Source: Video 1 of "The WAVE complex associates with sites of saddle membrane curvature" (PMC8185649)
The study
The authors use super-resolution and other live microscopy, mainly in neutrophil-like differentiated human HL60 (dHL60) cells, to ask how the WAVE complex, a regulator that promotes actin assembly, is spatially organised at the plasma membrane.

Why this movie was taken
It is part of the basic description of the WAVE complex in cells with an intact actin cytoskeleton. Two panels show different dHL60 cells expressing Hem1-EGFP (green), a tagged subunit of the WAVE complex. Left: 3D lattice light sheet imaging, 25 nM fMLP (chemoattractant) present throughout, captioned as one frame every 4 s; the gray overlay is the cell boundary defined by cytosolic Hem1. This panel is black in the last frame. Right: TIRF imaging of the ventral membrane, 10 nM fMLP present throughout, with CellMask DeepRed membrane dye in gray; both channels taken simultaneously, one frame every 2 s. Printed clock (min:s) runs from 00:00 to 03:02. Scale bar 5 µm (right panel).

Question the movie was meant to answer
Where is the WAVE complex in the cell, what pattern does it make, and how does this change over time as the cell changes shape?

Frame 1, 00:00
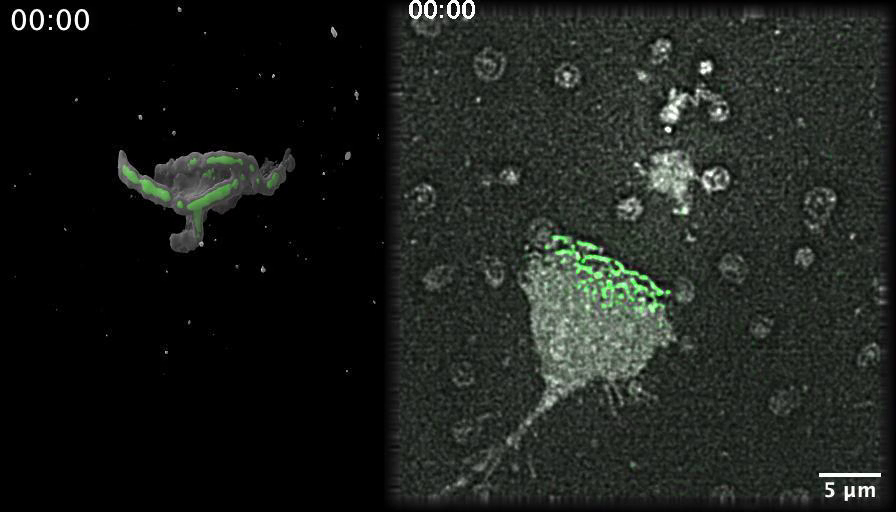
These neutrophil-like cells crawl by pushing out thin actin-filled sheets, lamellipodia, and the WAVE complex tells the cell where to build them. In neutrophils generally, fMLP binds a G-protein-coupled receptor, and signalling through Gi and PI3K raises active Rac. Rac and PIP3 recruit and activate WAVE, which switches on Arp2/3 to grow branched actin against the membrane. Hem1 is the blood-cell subunit of the complex, so Hem1-EGFP reports where WAVE concentrates, though not whether it is active. The movie asks what pattern WAVE makes and how that pattern follows changes in shape. The chemoattractant is present throughout, and if it is uniform, the cells must set their own front and back.

Both cells are already polarised or protruding. In the lattice light sheet cell, Hem1 lies in elongated bands along the rims of several upright folds or sheets, with another strip running down a narrow stalk, while the surfaces between them are largely free of enrichment. In the TIRF cell, Hem1 is confined to the front of the ventral membrane, as broken curved lines along the edge with a mesh of short segments a few micrometres behind. The body and the long, thin tail, probably adherent membrane left as the rear retracts, lack it.

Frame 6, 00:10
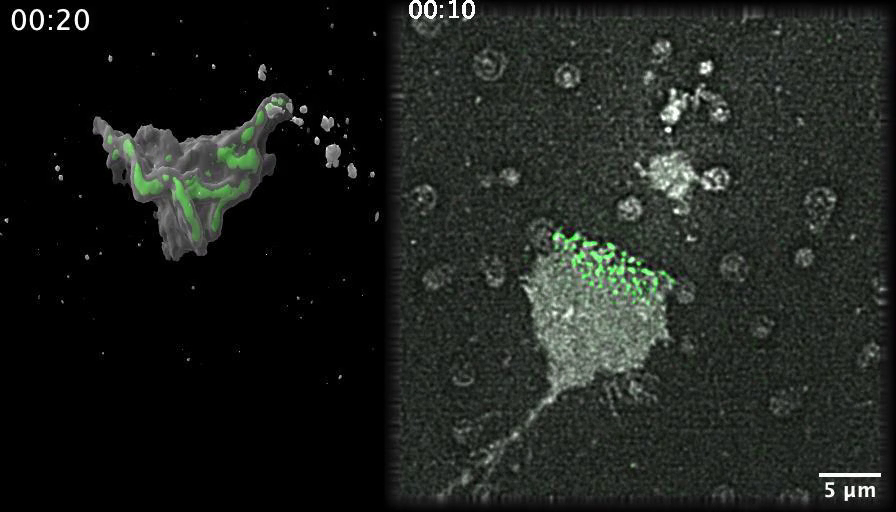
WAVE is being rebuilt within seconds at the protruding front, while the overall polarity of each cell holds. In the lattice light sheet cell, whose own clock has advanced 20 s, the upright sheets spread and the narrow stalk broadens into a folded sheet. Hem1 keeps to narrow strips: the strip on the stalk persists along its ridge, and a second forms beside it, first as short pieces and then as a continuous band. Other bands along the rims break up and re-form, as expected if WAVE exchanges quickly between membrane and cytosol.

In the TIRF cell, over 10 s, the front gains roughly 1 µm along most of its length and only 0.1–0.3 µm at the corner farthest from the clumps of membrane on the glass, so it swings slightly as it advances. Meanwhile the curved Hem1 lines break into separate spots, mostly in the last 4 s. Protrusion therefore continues under a fragmented line, and the breakup looks like turnover of WAVE assemblies more than a halt; in these cells generally, actin polymerisation helps strip WAVE from the membrane. The edge lifting off the glass, or slight defocus, could also break up the lines. The body and tail still lack Hem1.

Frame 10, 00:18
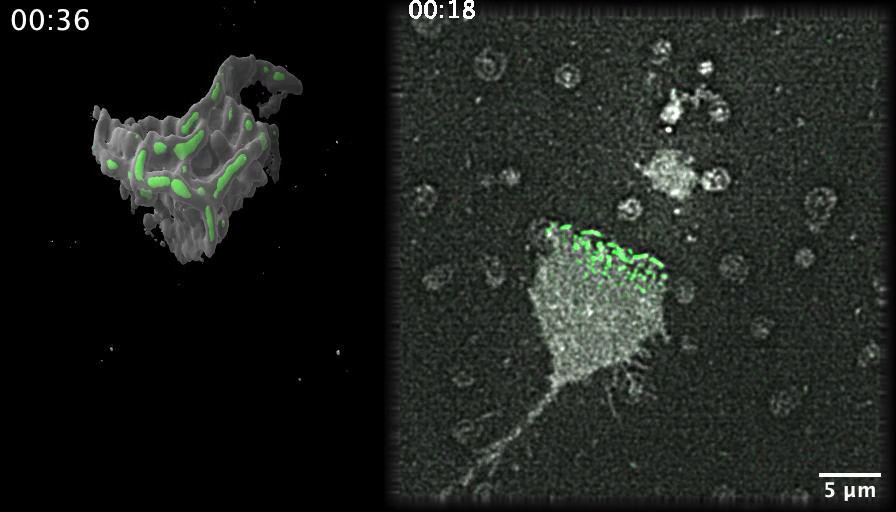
WAVE keeps moving to whichever membrane edges and ridges are being built. In the lattice light sheet cell, over 16 s on its own clock, one upright sheet grows into a tall, curling flap. Hem1 collects along its rim, forming a nearly continuous band at 00:32, then falls to a few spots by 00:36 as the flap's base opens into gaps. The flap may be withdrawing or simply thinning, since a very thin sheet holds too little cytosolic Hem1 to render. Meanwhile new folds divide the cup-like upper surface, and Hem1 marks their crests as short bars. The brief rise at 00:32 is cell-wide, so it could partly be rendering.

In the TIRF cell, Hem1 spots give way to short, curved lines along a front that keeps advancing at roughly 5 µm per minute, about 0.7 µm in these 8 s. The earlier breakup was therefore transient and did not stop protrusion, consistent with continual WAVE turnover, although focus or contact changes remain possible. Front–rear polarity persists.

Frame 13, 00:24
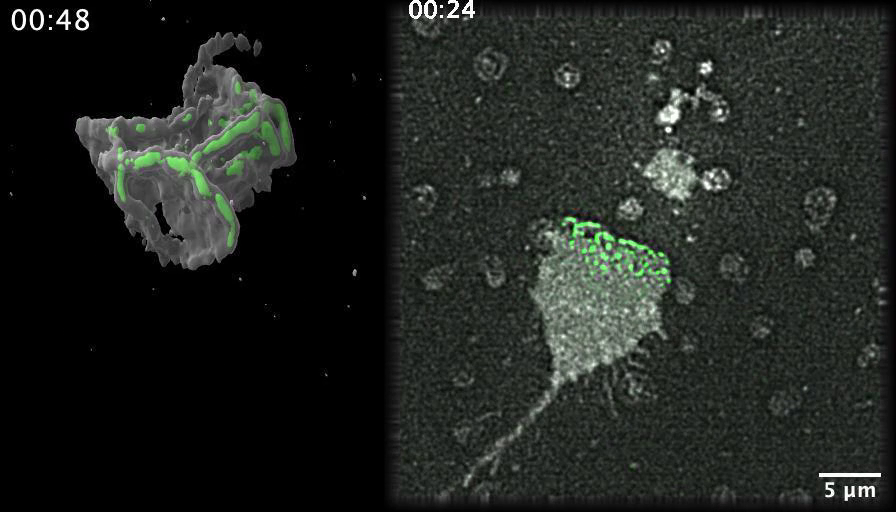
WAVE is joining into long strips as ridges grow into sheets, and it leaves the protrusion that is failing. Over 12 s on the lattice light sheet cell's own clock, Hem1's short bars on the upper folds lengthen and link up. One band, with small gaps, now crosses the cup and runs down the edge of the broadening stalk sheet, while others line ridges and a new rim on the far side. Such growth would fit WAVE recruitment and actin-driven extension reinforcing each other, though actin is not imaged. Hem1 is not simply accumulating everywhere: a band on the back rim forms by 00:40, then shrinks to spots by 00:44. The tall flap loses its remaining Hem1 as it breaks into fragments, which favours withdrawal, although thinning below detection remains possible.

In the TIRF cell, the front creeps forward by perhaps half a micrometre, with a more continuous Hem1 line at its edge. Behind it, the mesh keeps rearranging into spots and short curves.

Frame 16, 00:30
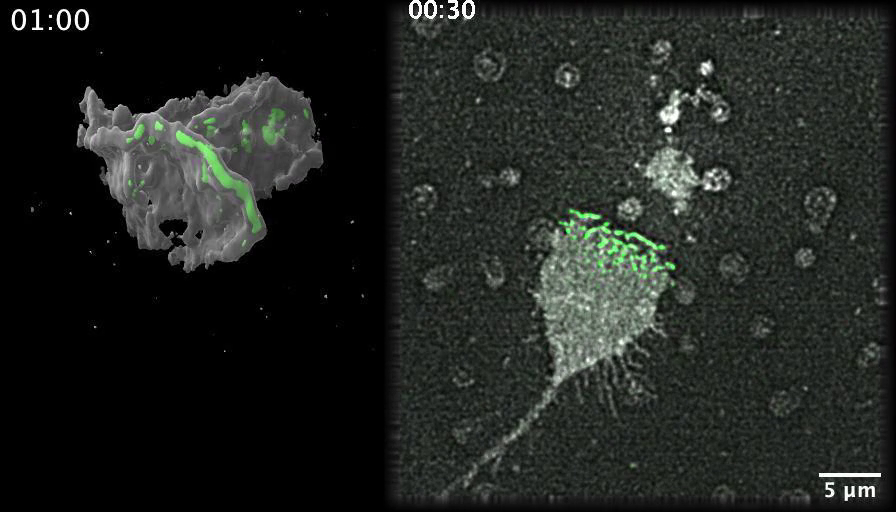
The lattice light sheet cell is concentrating WAVE on one advancing edge while its other sheets lose it. Over 12 s on this cell's clock, the strip along the stalk sheet becomes thicker and nearly continuous, and that edge keeps moving outward. The neighbouring sheet also spreads at first, but its crest and rim bands shrink to patches, mostly between 00:52 and 00:56, and its outward movement nearly stops. Sheets may compete for a limited WAVE pool or upstream signal, though this is a guess. A general drop in signal would not explain the strong surviving strip. The tall flap is now gone, supporting withdrawal.

In the TIRF cell, the front advances roughly half a micrometre, led by an almost continuous Hem1 line increasingly separated from the mesh behind it. At the rear, the thin fibres beside the tail lengthen and become more numerous, probably retraction fibres left attached as the trailing edge moves forward. They lack Hem1.

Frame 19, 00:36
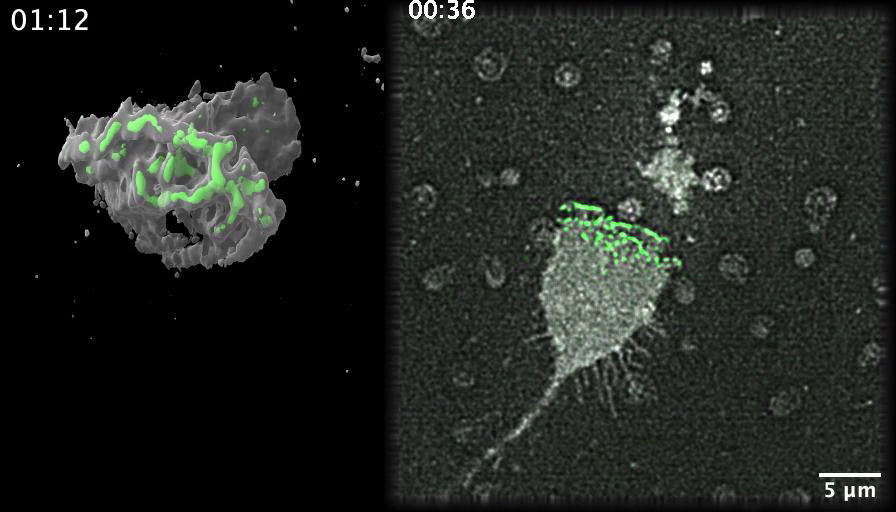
The lattice light sheet cell is redistributing WAVE from one long edge onto a set of new ridges. Over 12 s on its own clock, the dominant Hem1 strip first becomes wavy, then breaks into separate bars by 01:08 as its sheet folds into lobes. Meanwhile a new Hem1 band appears on the near flank at 01:04, and ridges rise around open hollows there. By 01:12 the bars have lengthened and joined into a branching band along these crests, while the large neighbouring sheet has lost nearly all its Hem1. Hem1 thus follows the folding edge rather than a fixed front. The hollows resemble ruffle cups, but nothing here shows them closing or taking up fluid. The earlier strip's dominance lasted only seconds, so any competition between sheets has no lasting winner.

In the TIRF cell, the front gains about half a micrometre behind the same narrow Hem1 line, now with small breaks, while the mesh behind it becomes more spotty. This cell holds one stable front despite constant local rearrangement of WAVE.

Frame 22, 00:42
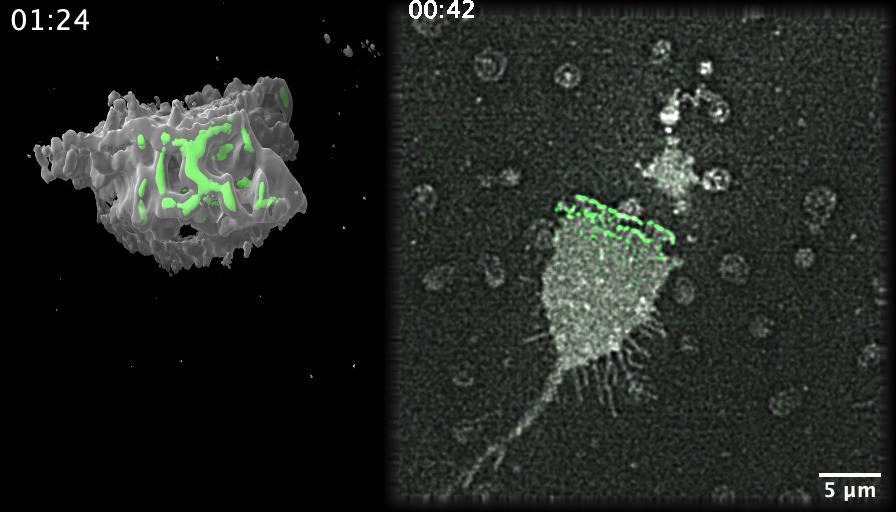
The lattice light sheet cell is concentrating WAVE on the walls of a honeycomb of ridges, and clearing it from older protrusions. Over 12 s on its own clock, the branching band breaks into separate bars, then the central bars thicken and join into one strip by 01:24. That strip runs along the wall shared by two open hollows, one of them newly defined. The bars on the outlying arm are nearly gone by 01:20, and the arm persists as a knobbly, Hem1-poor projection. The large back sheet lowers and develops gaps, consistent with withdrawal where WAVE is scarce. A neighbouring lobe, by contrast, spreads outward carrying short Hem1 bars. The hollows stay open, so there is still no evidence of cup closure.

In the TIRF cell, the front gains a little over half a micrometre, and some of the mesh lines up into a second broken row roughly parallel to the edge. This row could be WAVE left behind by the advancing edge, or newly recruited to ventral folds.

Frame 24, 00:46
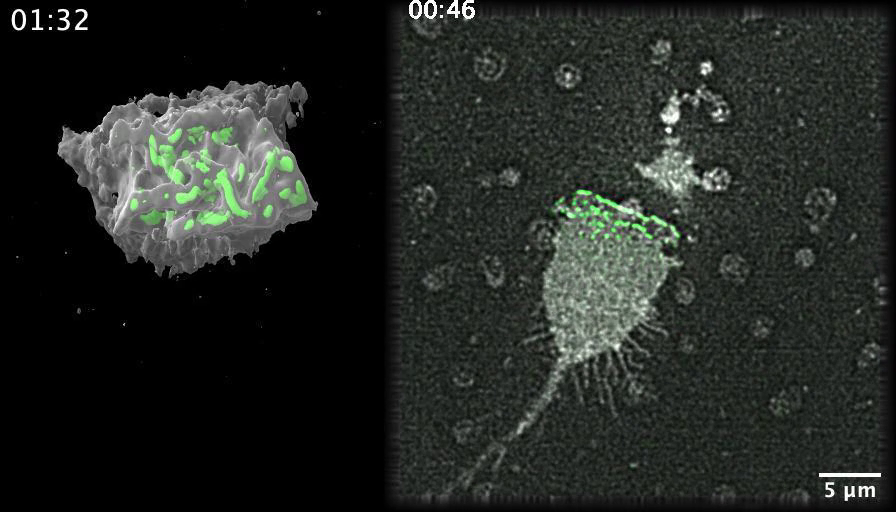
The lattice light sheet cell is dismantling its dominant WAVE strip and spreading Hem1 over many smaller ridges. Over 8 s on its own clock, the strip's upper part breaks into irregular patches as the wall beneath it loses its outline. Its lower part briefly thickens at 01:28, then splits into short bars by 01:32. One curved bar outlasts the rest on its ridge, so neighbouring WAVE assemblies turn over on different schedules, probably because recruitment and removal are balanced locally. By 01:32 the spreading lobe has gained a long bar and several patches, and Hem1 marks a new near-side ledge. The hollows are remodelled into a more open basin with no visible sealing, which favours transient ruffling over cup closure. The Hem1-poor arm shortens, consistent with withdrawal.

In the TIRF cell, the front gains roughly half a micrometre behind a more continuous Hem1 line. The second row advances almost as fast, staying about 1–1.5 µm behind the edge. WAVE simply left behind would stay put on the glass, so this favours renewed recruitment there. In HL-60 cells, WAVE lines under the cell have been seen moving forward together with lines of close contact, read as the edges of separate sheets pressed onto the glass (PMC5614560); that may be what this row is.

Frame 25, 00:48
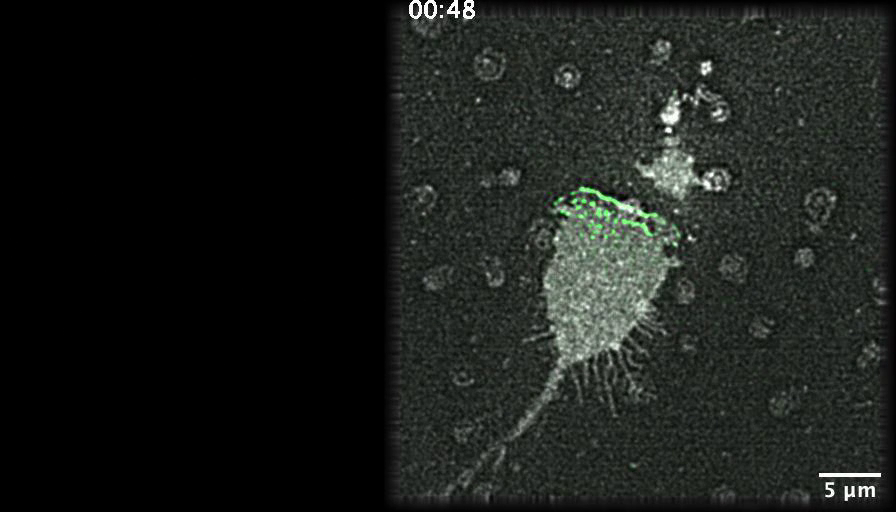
WAVE is still being rebuilt locally along the TIRF cell's front, even over 2 s. The Hem1 line along most of the leading edge is more continuous, while toward the tapering corner it thins to spots. About 1–1.5 µm behind the edge, several separate Hem1 spots now appear as one short, nearly unbroken line. Such joining while the row travels forward fits fresh recruitment, probably to a ventral fold or a second small lamellipodium under the first. A membrane fold coming closer to the glass could look the same, and a single frame cannot separate these. The front edges forward by about 0.3 µm, in line with its recent pace, and the body, tail and retraction fibres still lack Hem1.

The lattice light sheet recording has ended, so its blank panel says nothing about that cell. It was last seen with Hem1 in many short bars on shifting ridges, without one lasting front.

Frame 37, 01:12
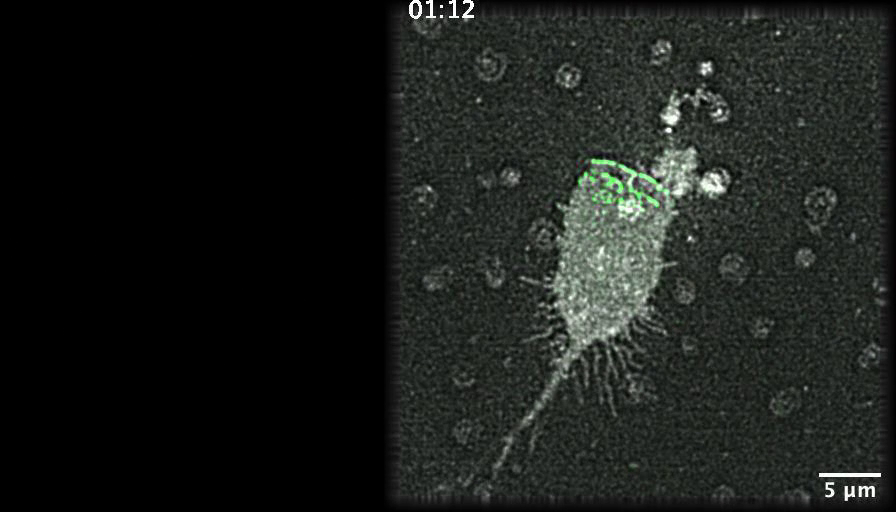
The TIRF cell is gathering WAVE onto a narrower, more coherent front while it crawls steadily. Most of the front advances about 3 µm in 24 s, a little over 7 µm per minute, while the body-tail junction moves roughly half as far, so the cell is lengthening as it goes. The Hem1 line breaks at 00:52, then consolidates into a smooth arc by 01:08. Hem1 spots at the corner away from the membrane deposit fade as the front narrows, probably limiting protrusion to the centre. At the other corner, Hem1 forms a short, smooth line by 01:04–01:06, then breaks and fades by 01:12 as this corner reaches the deposit, while the central arc persists. Contact may be discouraging WAVE there, but one brief loss cannot show it.

About 1.5 µm behind, the second row scatters into spots, then re-forms as a curved line further forward by 01:04–01:08. By 01:12 short segments link it toward the leading line. Keeping pace in this way strengthens the case for fresh recruitment to ventral folds over WAVE left behind.

The bright membrane cluster under the front stays fixed to the glass, so the cell is probably crawling over deposited membrane. More fibres along the flank and rear, Hem1-poor like the tail, fit retraction from adhesions.

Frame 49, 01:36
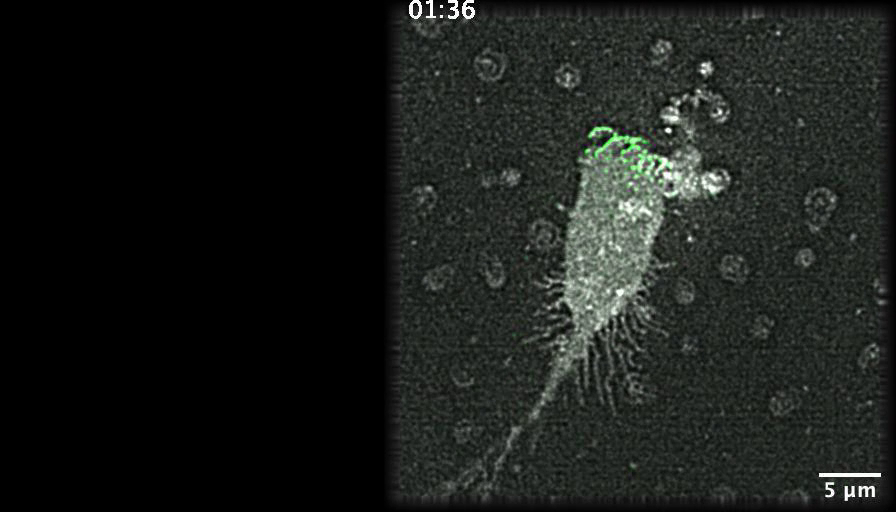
The TIRF cell is breaking up its single WAVE front and rebuilding it in pieces, without losing direction. The smooth Hem1 arc fragments by 01:20, leaving a short bar at the corner away from the membrane deposit. This bar keeps advancing, with a dark gap behind it, suggesting a tip touching the glass ahead of a sheet arched away from it. By 01:36 a scalloped line links much of the front again, so the coherent arc was only a phase.

Where the front meets the deposit, Hem1 forms curved segments and loops roughly 1 µm across from 01:20, then mostly spots and short arcs. WAVE may be following membrane bent around this obstacle. The deposit also changes shape, so the cell probably pushes or pulls it, but uptake is not shown.

The front gains about 2.5 µm, while the body's tapered rear moves up about 1.5–2 µm and the body narrows. Protrusion is therefore still outpacing retraction, stretching the cell. Hem1 stays out of the rear and its fibres.

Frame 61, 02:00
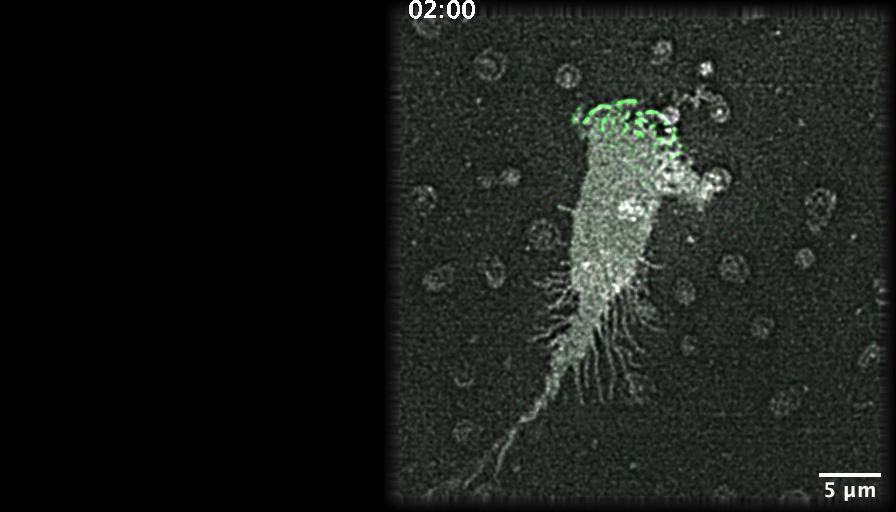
The TIRF cell reassembles WAVE into one front, then splits and widens it while still advancing 2–3 µm. By 01:40 the central Hem1 pieces have joined into a smooth arc, which pushes forward and draws level with the corner bar by about 01:48. The bar meanwhile shrinks to spots and drifts sideways, so leading did not make it the new front.

From 01:52 the arc breaks into scalloped segments, and the front spreads toward the deposit, to roughly 8 µm wide. There, at 01:56–02:00, Hem1 arcs wrap around a small bright particle fixed to the glass. The particle had a dark surround long before the cell arrived, probably from image reconstruction, so most of the gap inside the arcs need not be arched membrane. WAVE is probably following an edge bent around the obstacle; neither closure nor uptake is visible. Nearby, part of the deposit shifts or disappears, as expected if the cell pushes it.

Hem1 spots behind the edge clear from ground the front has passed, again favouring local turnover over material left behind. The rear narrows and advances less than the front, so the cell keeps stretching, with Hem1 still absent there.

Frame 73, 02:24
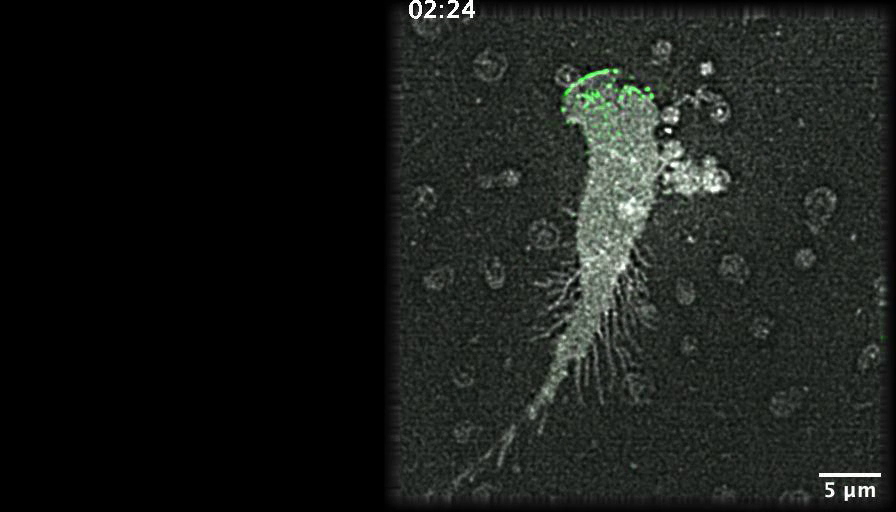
The TIRF cell is disengaging from the membrane deposit and concentrating WAVE on the opposite side of its front, so its advance becomes lopsided. The Hem1 arc around the bright particle reaches the particle's far side at 02:02, shrinks to patches by 02:04–02:06 and is gone by 02:08. Hem1 along the far shoulder meanwhile joins into a smooth arc by 02:12, which lasts until 02:20. That shoulder fans outward while the deposit side lags with only short segments and spots. By 02:24 the arc is beginning to break at its outer corner.

The far half of the front gains 2–3 µm and the deposit side only 1–2 µm, and the membrane bridging to the deposit draws back after the Hem1 has left. The particle and the deposit remain outside, which argues against uptake. In these cells generally, WAVE is extinguished at barriers that do not move (PMC8719638), so contact may locally disfavour protrusion here; or WAVE may simply be reinforcing the freer edge, and the movie cannot say which.

Hem1 spots behind the arc keep rearranging. The rear narrows, the tail thins into broken strands and further flank fibres are exposed, consistent with retraction from adhesions, all without Hem1.

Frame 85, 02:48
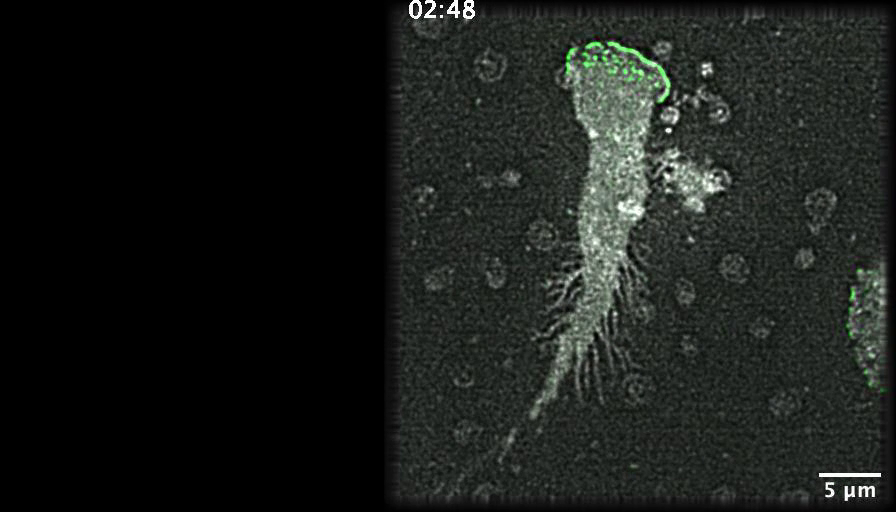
The TIRF cell is moving WAVE back to the side of its front nearest the deposit, reversing its lopsided advance. The far-shoulder Hem1 arc breaks up from 02:28, and that outer corner is nearly empty by 02:32–02:36. Meanwhile, short segments on the deposit side join into a strip by 02:36. By 02:48 it is nearly continuous and curls around a corner that bulges outward. The front gains 2–3 µm, and the far corner regains a short Hem1 line. The deposit-side shoulder had lagged, so its recovery as it moves past fits local inhibition by contact. The far corner fits less simply: it loses its Hem1 while meeting a small membrane patch, then regains some while still overlapping it. Spontaneous switching of WAVE assemblies would look the same. Hem1 spots behind the edge again keep pace with it.

A second cell enters the field, travelling roughly perpendicular to the first, with broken Hem1 along its leading edge. The different headings fit self-set polarity in uniform fMLP, though two cells are weak evidence.

The first cell's body narrows and pulls from the deposit, leaving thin strands, and its tail thins, all Hem1-poor.

